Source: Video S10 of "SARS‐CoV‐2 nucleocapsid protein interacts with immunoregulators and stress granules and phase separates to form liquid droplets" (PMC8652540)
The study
The authors look for host proteins that bind NCAP in A549 human lung cancer cells, and study how purified NCAP behaves when mixed with RNA. The human stress granule protein G3BP1 is used as the comparison protein.

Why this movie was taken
It is the G3BP1 control in a test of the physical properties of protein droplets. There are no cells in the field. Recombinant G3BP1 fused to a red fluorescent protein (RFP), purified from bacteria, was mixed with total RNA from arsenite-treated A549 cells to form droplets, and a drop was placed in a glass-bottom dish. Red shows RFP-G3BP1. Single panel, 109 frames, 512 by 512 pixels. The methods describe a Zeiss LSM 780 confocal microscope, with droplet movies taken every 0.5 s for 5 or 20 min; this does not match the frame count, so the time between frames in this file is unsure. No clock or scale bar is visible.

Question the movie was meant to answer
What, if anything, happens to the RFP-G3BP1 droplets over time while they are in contact with the glass?

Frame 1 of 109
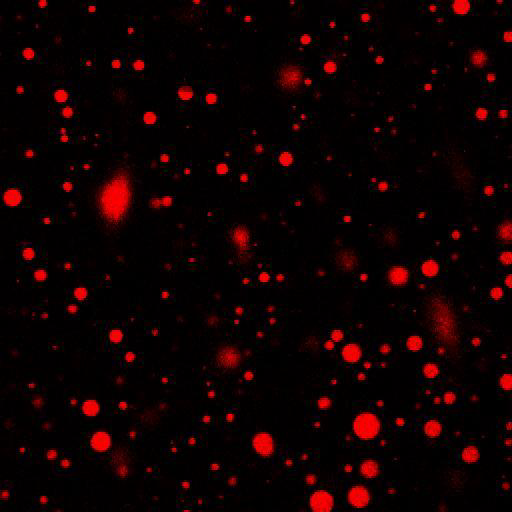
RFP-G3BP1 has already phase-separated with the RNA: the protein is concentrated in many droplets, leaving a dark, protein-poor solution, although display contrast may hide some dilute protein. In cells, G3BP1 is the core scaffold of stress granules. Other work shows that it dimerizes through its NTF2-like domain and binds RNA through its RRM and disordered regions, so RNA can bridge dimers into a condensing network (PMC12866838). This is probably not a G3BP1-only mixture, however: the study's GFP-NCAP wetting movie and its two-channel movie show this same field, with GFP-NCAP in essentially the same droplets. In other work NCAP binds the NTF2-like domain and can inhibit G3BP1 condensation with RNA (PMC8368218), while forming RNA condensates that take up G3BP1 in cells (PMC7820290). RFP-G3BP1 could therefore be a scaffold here or a client of NCAP droplets. No cellular machinery should be acting.

The condensates range from specks to large discs, nearly all with smooth, round outlines, as expected if surface tension shapes a liquid, though one frame cannot exclude droplets that have since gelled. A few hazy bodies, some elongated, lie outside the focal plane; whether above or below it cannot be told yet. Some neighbours nearly touch, but no merging can be judged yet.

The test is what contact with glass does. Liquid droplets could fuse, or wet the surface and spread if adhesion outweighs cohesion; stiffer or poorly wetting ones would stay round and separate.

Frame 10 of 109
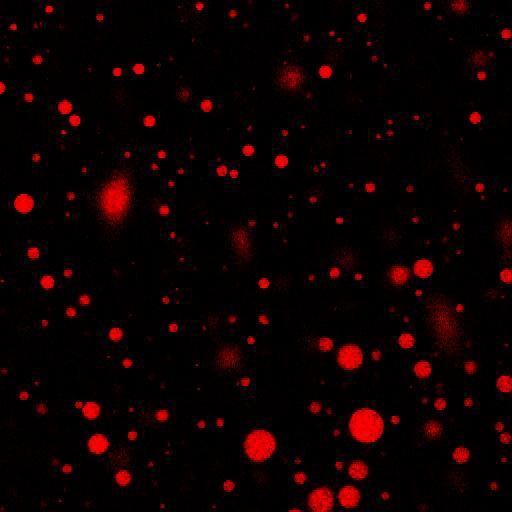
The RFP-G3BP1 condensates are liquid enough to fuse: two small neighbours beside a large droplet touch, pass through a briefly elongated shape and relax into one round body within about three frames. Surface tension is evidently rearranging the protein-RNA network, as expected when its bonds break and re-form quickly.

Small sharp droplets wander by about their own diameter, so they are free in solution, while the hazy, elongated bodies stay put, probably stuck to the glass just below the focal plane. Several compact droplets have likewise stopped, then dimmed and blurred in place. The simplest reading is landing followed by wetting, with adhesion flattening the droplet out of the optical section, though a single plane cannot prove spreading. RFP also loses about a fifth of its signal relative to GFP-NCAP in moving and stationary droplets alike, most simply by bleaching, so only the stronger local fading can count as landing.

Large droplets widen without visible partners. One does so while still shifting sideways, probably sinking into focus. The largest disc widens by about a quarter while its centre does not move, so it is probably already held by the glass, and wetting may contribute; unseen fusion above remains possible.

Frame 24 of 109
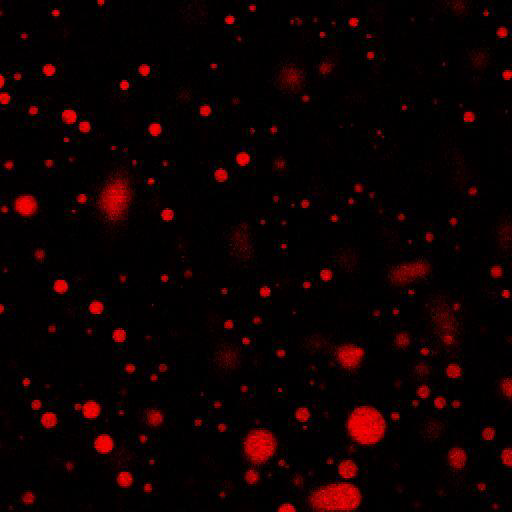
Where the RFP-G3BP1 droplets sit now decides how their fusions end. A small free pair touches and becomes one larger, round droplet within about two frames, so the condensate is still fluid. By contrast, a large droplet that had already gone hazy joins its sharp neighbour early in the interval, and the product remains a rod, dimming and blurring in place over about nine frames. Its size alone would slow rounding only modestly, so adhesion to the glass is probably pinning its edge against surface tension; local stiffening remains possible. This suggests that the older elongated bodies are also fusions stuck to the glass.

Another large pair at the field edge touches and joins around frames 16–18 and is still elongated six or more frames later; its greater size could explain that, so pinning is not yet required. Several individual droplets fade in place, consistent with landing and flattening below the focal plane. Bleaching alone is unlikely, since their neighbours dim only slightly. More droplets therefore appear to be wetting, with larger ones starting to blur.

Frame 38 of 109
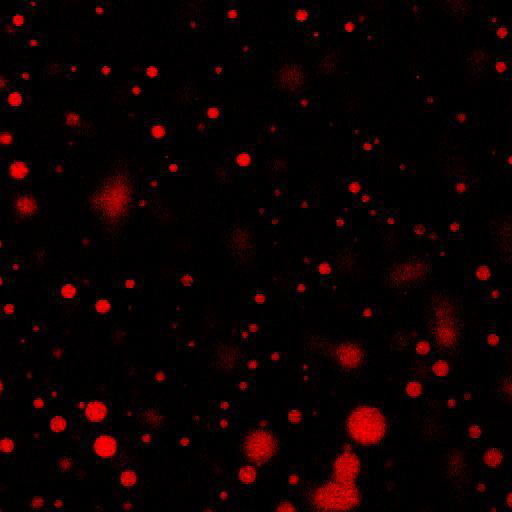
The G3BP1 condensates on the glass now act as sinks, capturing free droplets without recovering a round shape. A sharp droplet touches the old hazy body and is drawn in within about three frames, leaving a blurred bulge on that side. Another droplet joins a faint patch elsewhere and brightens one end of it. Capillary forces probably pull the newcomer into the adhered layer, while the pinned edge keeps a record of where it entered.

The large pair from the previous interval is still elongated some 16 frames after joining, when a neighbour fuses to it through a neck around frames 34–35. By contrast, a free pair near a large hazy droplet goes from elongated to nearly round in about three frames. Size alone would predict only a few times slower rounding, so this favours pinning, though gelation at the surface is not excluded.

Several lone droplets stop and fade beside bright neighbours, so landing and probable wetting continue. One of them loses most of its signal between frames 26 and 38 in GFP-NCAP as well as RFP-G3BP1, so the whole condensate is leaving the optical section, not just bleaching.

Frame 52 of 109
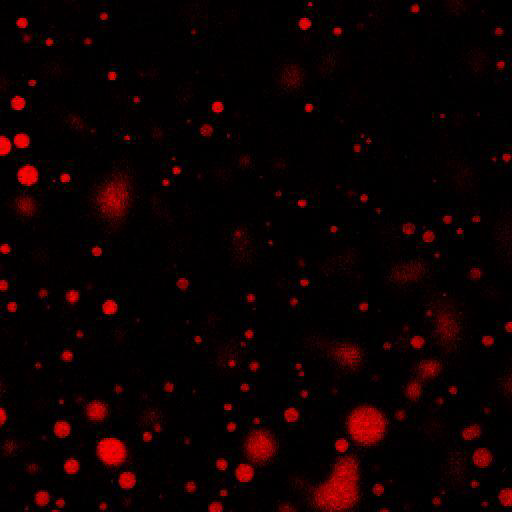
The adhered G3BP1 condensates still flow, which argues for liquids held by the glass rather than solid gels. In the large fused body, the neck to its newest partner fills in over roughly seven frames, yet the mass remains boot-shaped to the end. Surface tension quickly erases the sharpest curvature, while adhesion probably pins the outer edge, although slow rounding of so large a body would look similar. The bulge left by the captured droplet in the old hazy body also mostly smooths away, so I overstated the pinned edge as a lasting record: it can creep.

Landing continues. A droplet in a close trio goes from sharp to hazy and elongated, its edge now meeting a neighbour that is also blurring, as if wetted layers were joining. Several older bodies dim further in place, consistent with spreading. The largest nearby disc stays fixed and round, but its edge has become about three times broader than at the start, the same softening that other droplets showed after they stopped. It has therefore probably begun to wet, without yet losing its circular outline.

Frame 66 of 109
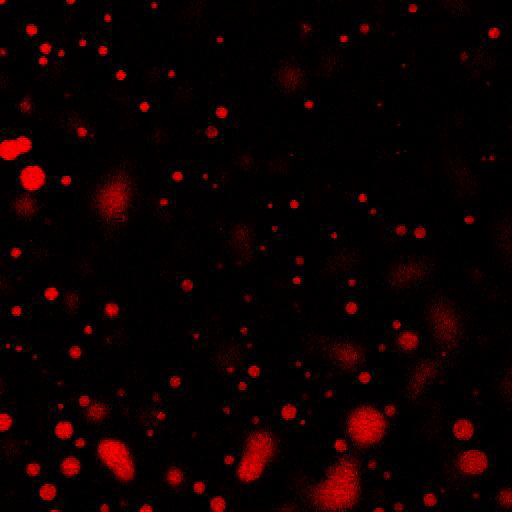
Fusion has now reached the large G3BP1 condensates, and it again runs at a pace expected of a liquid. Two big droplets, both nearly stationary, each take in a neighbour that drifts into contact. Within about five frames or fewer, the necks fill and each pair becomes a smooth capsule. A small free pair touches and is round again in about four frames. The capsules are several times wider, so their remaining elongation does not yet require pinning. One does have a blurred end at its older partner, which had probably begun wetting the glass before fusing. At the opposite side, a third large pair has only just joined.

The trio supports the idea of joining wetted layers: its two blurring members merge by frame 54 into a rod, which then dims in place without rounding. Elsewhere, lone droplets soften and fade where they sit, so landing continues. The largest disc stays round, while the boot-shaped body keeps its asymmetry, consistent with glass holding its edge.

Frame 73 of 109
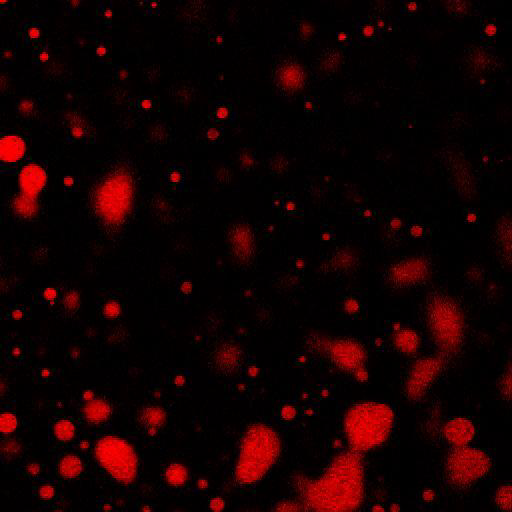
The adhered G3BP1 condensates are still there as substantial bodies: between frames 71 and 73 the hazy ones brighten together across the field while many small free droplets fade. So synchronous a change is most simply the focal plane moving toward the glass, not new condensation. It supports attached bodies lying below free droplets, and means I over-read some earlier dimming as spreading, since focus could have contributed. Their elongated shapes persist in the lower section.

Fusion continues meanwhile. The newly joined large pair beside another big disc becomes nearly round by about frame 69, whereas the two capsules, only somewhat larger, remain elongated. This now favours glass pinning for the capsules, although the rounded pair is partly cut off by the field edge. The largest disc takes in a small neighbour around frames 71–72, leaving a rounded shoulder. Other bodies now appear to touch, including this disc and the boot-shaped mass, but the lower section may simply reveal wider bases, so these are not yet secure fusions.

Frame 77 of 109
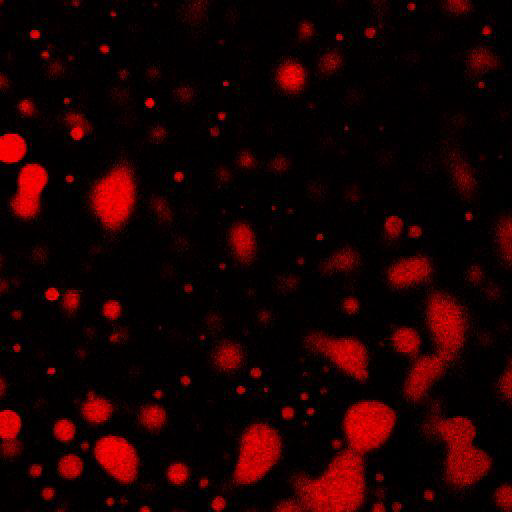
The G3BP1 liquid keeps flowing inside attached condensates while their contacts with the glass probably limit rounding. The small droplet touching the wedge-shaped body is joined to it by frame 74, yet it remains a blunt tip three frames later. A free droplet of that size would have rounded by now, so the glass-bound edge is probably holding the newcomer. At the far left, the sharp disc's narrow neck to its hazy partner broadens steadily into a capsule.

Near the right edge, a disc that had only abutted a broad attached body loses the boundary between them around frame 76 and also meets the faint patch beside it. This makes one lobed mass, consistent with wetted layers joining. By contrast, the largest disc smooths its shoulder but its notch with the boot-shaped mass barely changes, so their fusion is still unproven.

The attached bodies' further brightening at frame 74 is field-wide, so it most likely completes the focal shift rather than reporting growth.

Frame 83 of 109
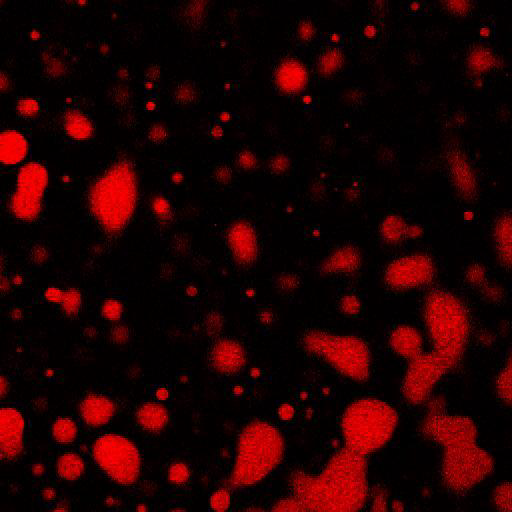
The G3BP1 liquid is now mainly being collected by the patches already on the glass. At upper left, the sharp droplet resting against a hazy body loses its separate outline around frames 80–81, and the two form one brighter ovoid. Beside the large diamond-shaped body, a small droplet arrives on a faint elongated patch at frame 80 and stays for the next three frames, so capture is likely, though overlap in depth is possible. At the lower left edge, the sharp disc and its hazy partner become a capsule.

Older joins relax slowly: the far-left capsule's waist fills further, and the wedge's blunt tip is largely absorbed into its corner. Holding there was therefore a delay, not a permanent arrest, as expected for a liquid with a creeping contact line.

At frame 83 attached bodies again brighten and widen together, probably another small focal shift toward the glass. The new bridges then seen, including the disc beside the long right-hand body, are not yet secure fusions. The largest disc's notch with the boot-shaped mass persists.

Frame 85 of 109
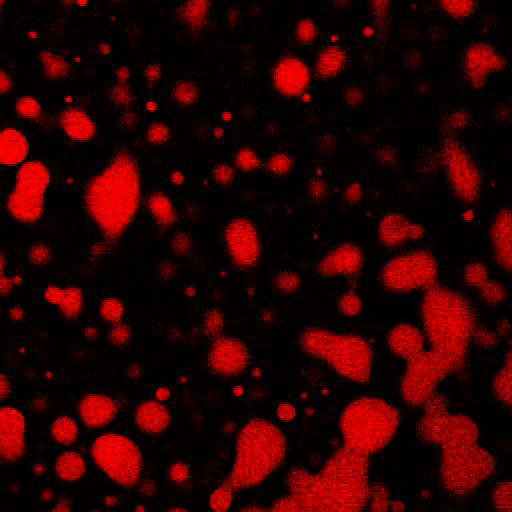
The G3BP1 condensates change little in these two frames. The shift toward the glass that began at frame 83 probably continues, since attached bodies all over the field brighten and widen together while several small free droplets dim. This lower section shows how the liquid sits on the surface. Many bodies look broader near the glass, as expected for wetted caps, although brighter signal also makes blurred edges look wider. The upper-right body now appears three-lobed, probably an old fusion whose outline is held by adhesion. Faint patches with no sharp droplet above them also emerge, so some droplets probably dimmed earlier by flattening, not by leaving.

The droplet that landed beside the diamond-shaped body is no longer distinct from its patch. They form one smooth ovoid, which strengthens the case for capture. Near the centre right, a tiny droplet over a faint patch also loses its separate outline by frame 85, but defocus could explain that. The wider necks, including the one from the largest disc to the boot-shaped mass, remain unproven as new fusions.

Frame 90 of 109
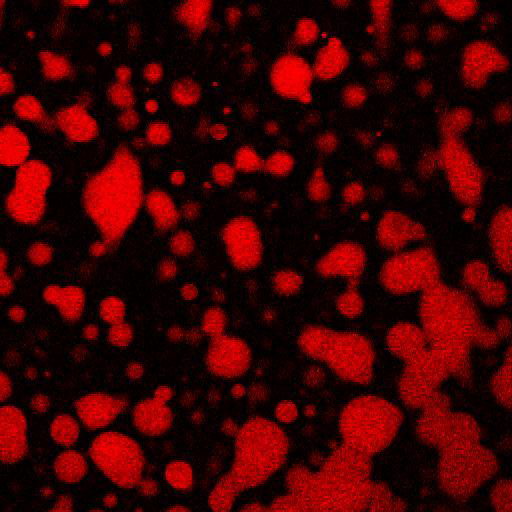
Individual G3BP1 droplets now show wetting more directly. Two small droplets, one in the upper middle and one near the centre, widen by roughly half between frames 85 and 88 while keeping fairly crisp edges and without a consistent loss of brightness. The section is nearly steady over these frames, and an older attached disc widens by only a few percent, so adhesion is probably pulling each droplet into a flatter cap. A compact droplet near the bottom edge starts the same way, widening by about a third by frame 90.

Attached bodies also keep collecting neighbours. Beneath the large bright disc near the top, a small droplet touches by about frame 87 and is a fused-looking tip by 89–90. A similar droplet joins the neighbouring disc, and at the bottom the pear-shaped body's thin neck to its small partner starts thickening by frame 88. Liquid flow probably fills that neck.

At frames 89–90, attached bodies again brighten and faint patches emerge throughout the field, most simply another focal shift toward the glass. The wider bridges among the large right-hand bodies therefore remain uncertain as new fusions.

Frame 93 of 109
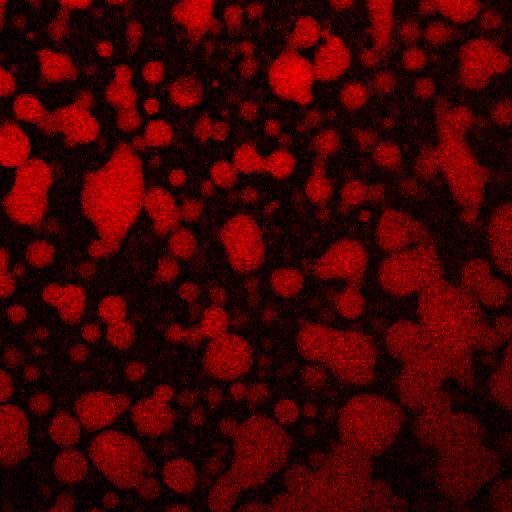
The G3BP1 condensates are most likely now being sectioned at their contact with the glass, which shows their footprints. From frame 90 to 93 the large bodies dim without shrinking, most strongly at lower right, while faint patches emerge elsewhere and several bright free specks vanish. Dissolution should erode their edges, and bleaching would not reveal new patches. A slightly tilted plane entering the glass, lower right first, fits best.

The footprints are broad and mostly irregular, and they outline the lobes of past fusions, so adhesion probably holds the liquid's edge there. Wetting is not uniform: several discs keep round footprints. The spaces between them also fill with a faint haze, about doubling since frame 90 in both RFP-G3BP1 and GFP-NCAP. Probably some protein is adsorbed on the glass, or very small droplets coat it, although blur from neighbours may contribute.

The dark gap enclosed between lobes of the large right-hand mass closes by frame 92, and the diamond-shaped body's tail now meets the droplet at its tip. Flow along the glass could do both, but wider bases coming into the section would look the same, so I would not count them as new fusions.

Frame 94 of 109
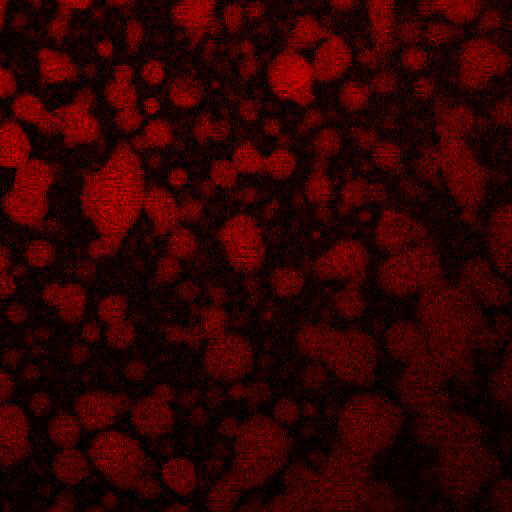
The G3BP1 condensates probably did not change materially in this single step. They lose signal across the whole field, by about a third at lower right but less than a fifth at upper left, while their lobes, notches and outlines stay where they were. A drop this fast and this synchronous, without shrinking edges, does not look like dissolution, and bleaching alone would not readily give the slope across the field. The tilted optical section passing further into the glass still explains it best.

The glass-bound layer therefore keeps its footprint: the lobed mass on the right, the largest disc with its notch and the diamond-shaped body with its tail all persist, as expected if adhesion holds their edges. Their softer boundaries come with weaker signal, so they are not evidence of further spreading, and no new fusion is secure.

A tiny speck near the centre right has kept the same position through the last ten or more frames of focal shifts. It is therefore more likely a small droplet resting on the glass than one drifting in solution.

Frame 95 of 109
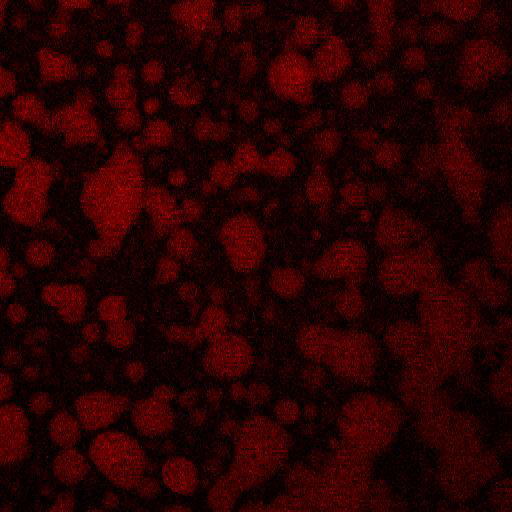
The G3BP1 condensates again show no secure change of shape, so the layer on the glass appears stable over this step. The signal loss now falls mainly on the upper and central bodies, which had stayed brighter, while the already dim lower-right mass changes little. That order fits a tilted optical section passing further into the glass, lower right first, better than protein leaving the droplets: the diamond-shaped body, the chain of three joined discs near the centre and the large right-hand lobes keep their outlines as they dim. Adhesion probably still holds those edges.

The tip on the bright upper disc looks softer, and the tapered body beside the diamond seems better joined to its small neighbour, but at this signal level neither shows real flow or fusion.

The tiny speck at centre right still holds its place, as expected if it is stuck to the glass.

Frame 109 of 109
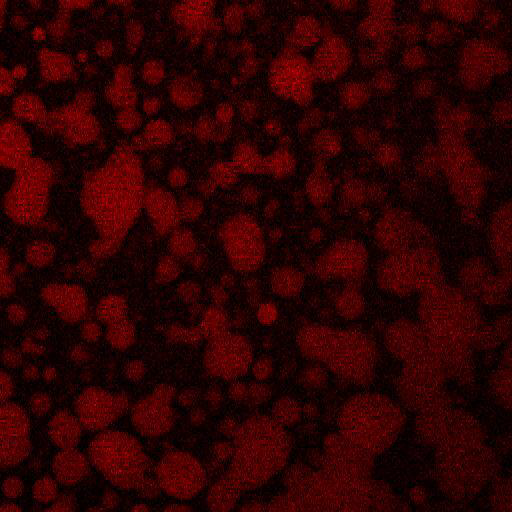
The G3BP1 droplets now show wetting most clearly, because the section stays near the glass and overall signal rises only slowly. The compact disc near the bottom edge keeps widening, by about a quarter in diameter from frame 95 to the end, nearly round, without a visible partner and without dimming. Its growth slows as it goes, and RFP-G3BP1 and GFP-NCAP give the same footprint, while older discs nearby change by only a few percent. This is most simply adhesion spreading a liquid into a broader cap that approaches a resting shape. The tiny speck at centre right also widens in place at nearly constant brightness, as expected of a small droplet spreading.

Supply from solution continues: two small droplets appear at lower left by frames 97–99 and broaden, and a bright, compact one appears near the centre at 105, still shifting slightly at the end, so probably landing but not yet spread.

Joining is slower. A lower-left disc's neck to its small lobe broadens toward a pear, but a joined pair above it keeps its notch, and the large right-hand mass barely changes, perhaps near equilibrium or pinned. Overall, the droplets behave as fusing liquids that land, wet and accumulate on glass, although gradual stiffening of older bodies is not excluded.

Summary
Recombinant RFP-G3BP1 and RNA from stressed cells form dense droplets without cellular machinery. The same field appears, frame for frame, in the study's GFP-NCAP and two-channel wetting movies, with GFP-NCAP in essentially the same droplets. These are therefore probably mixed NCAP–G3BP1–RNA condensates, not an independent G3BP1-only control. The droplets already exist at frame 1, so their nucleation is not seen. Small free pairs fuse and become round within about two to four frames (frames 1–66). Other droplets stop, probably land, then blur and dim in place. RFP loses about a third of its signal relative to GFP by frame 38 in all droplets, most simply by bleaching, but landed droplets fade in both channels. Attached bodies capture neighbours but round slowly: one fused mass is boot-shaped at frame 52 and remains irregular to the end, probably because glass adhesion holds its edge. From about frame 71, and especially frames 83–93, the focal plane apparently moves toward the glass and shows broad, often lobed footprints, with a faint haze between them. Much of the apparent growth then, and the dimming at frames 90–95, is therefore probably optical. With steadier signal in frames 95–109, one round droplet widens by about a quarter without dimming, and new droplets still arrive. Real times are unknown because the frame interval is unsure.

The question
RFP-G3BP1 droplets in contact with glass most likely wet it, flatten and merge into larger, irregular patches, while remaining fluid enough to take in neighbours. In other work too, protein condensates of very low surface tension wet and spread on ordinary glass (PMC10586374). The answer is partial. Fusion is clear (frames 1–10, 52–66 and 73–83). Spreading is best supported by single droplets that widen without a visible partner while the section is nearly steady (frames 85–88 and 95–109), as older neighbours barely change. The broad footprints at frame 93 agree, but the focal shift prevents using the change from frame 77 to 93 to measure spreading. One optical section gives no droplet height or contact angle. Wetting is uneven, since some footprints stay round, and stiffening of older bodies is not excluded. Because NCAP is probably present, this movie cannot show that G3BP1 alone wets glass.

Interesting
First, RFP-G3BP1 and GFP-NCAP share droplets and footprints. G3BP1 could be co-scaffold or only a client of NCAP–RNA droplets, and some bleed-through between channels cannot be excluded. I am confident that the fields match, less of the roles. The same assay with each protein alone, and with single-label controls, would decide.

Second, attached fusions keep lobes and notches while free pairs round quickly. The largest disc and the boot-shaped mass still show their notch at frame 109. This could mean pinned edges, gelation near the glass, or no true fusion there. I am fairly sure of the difference, less of its cause. Vary the glass coating, and compare fusion and photobleaching recovery in free and attached droplets of equal size.

Third, the compact droplet near the centre at frame 109 is brighter than its immediate neighbours, yet has a similar RFP-to-GFP ratio. Selective RFP bleaching of older bodies would have made them differ, so it is probably taller and not yet spread, though overall protein density could also differ. Z-stacks giving height and contact angle would decide.

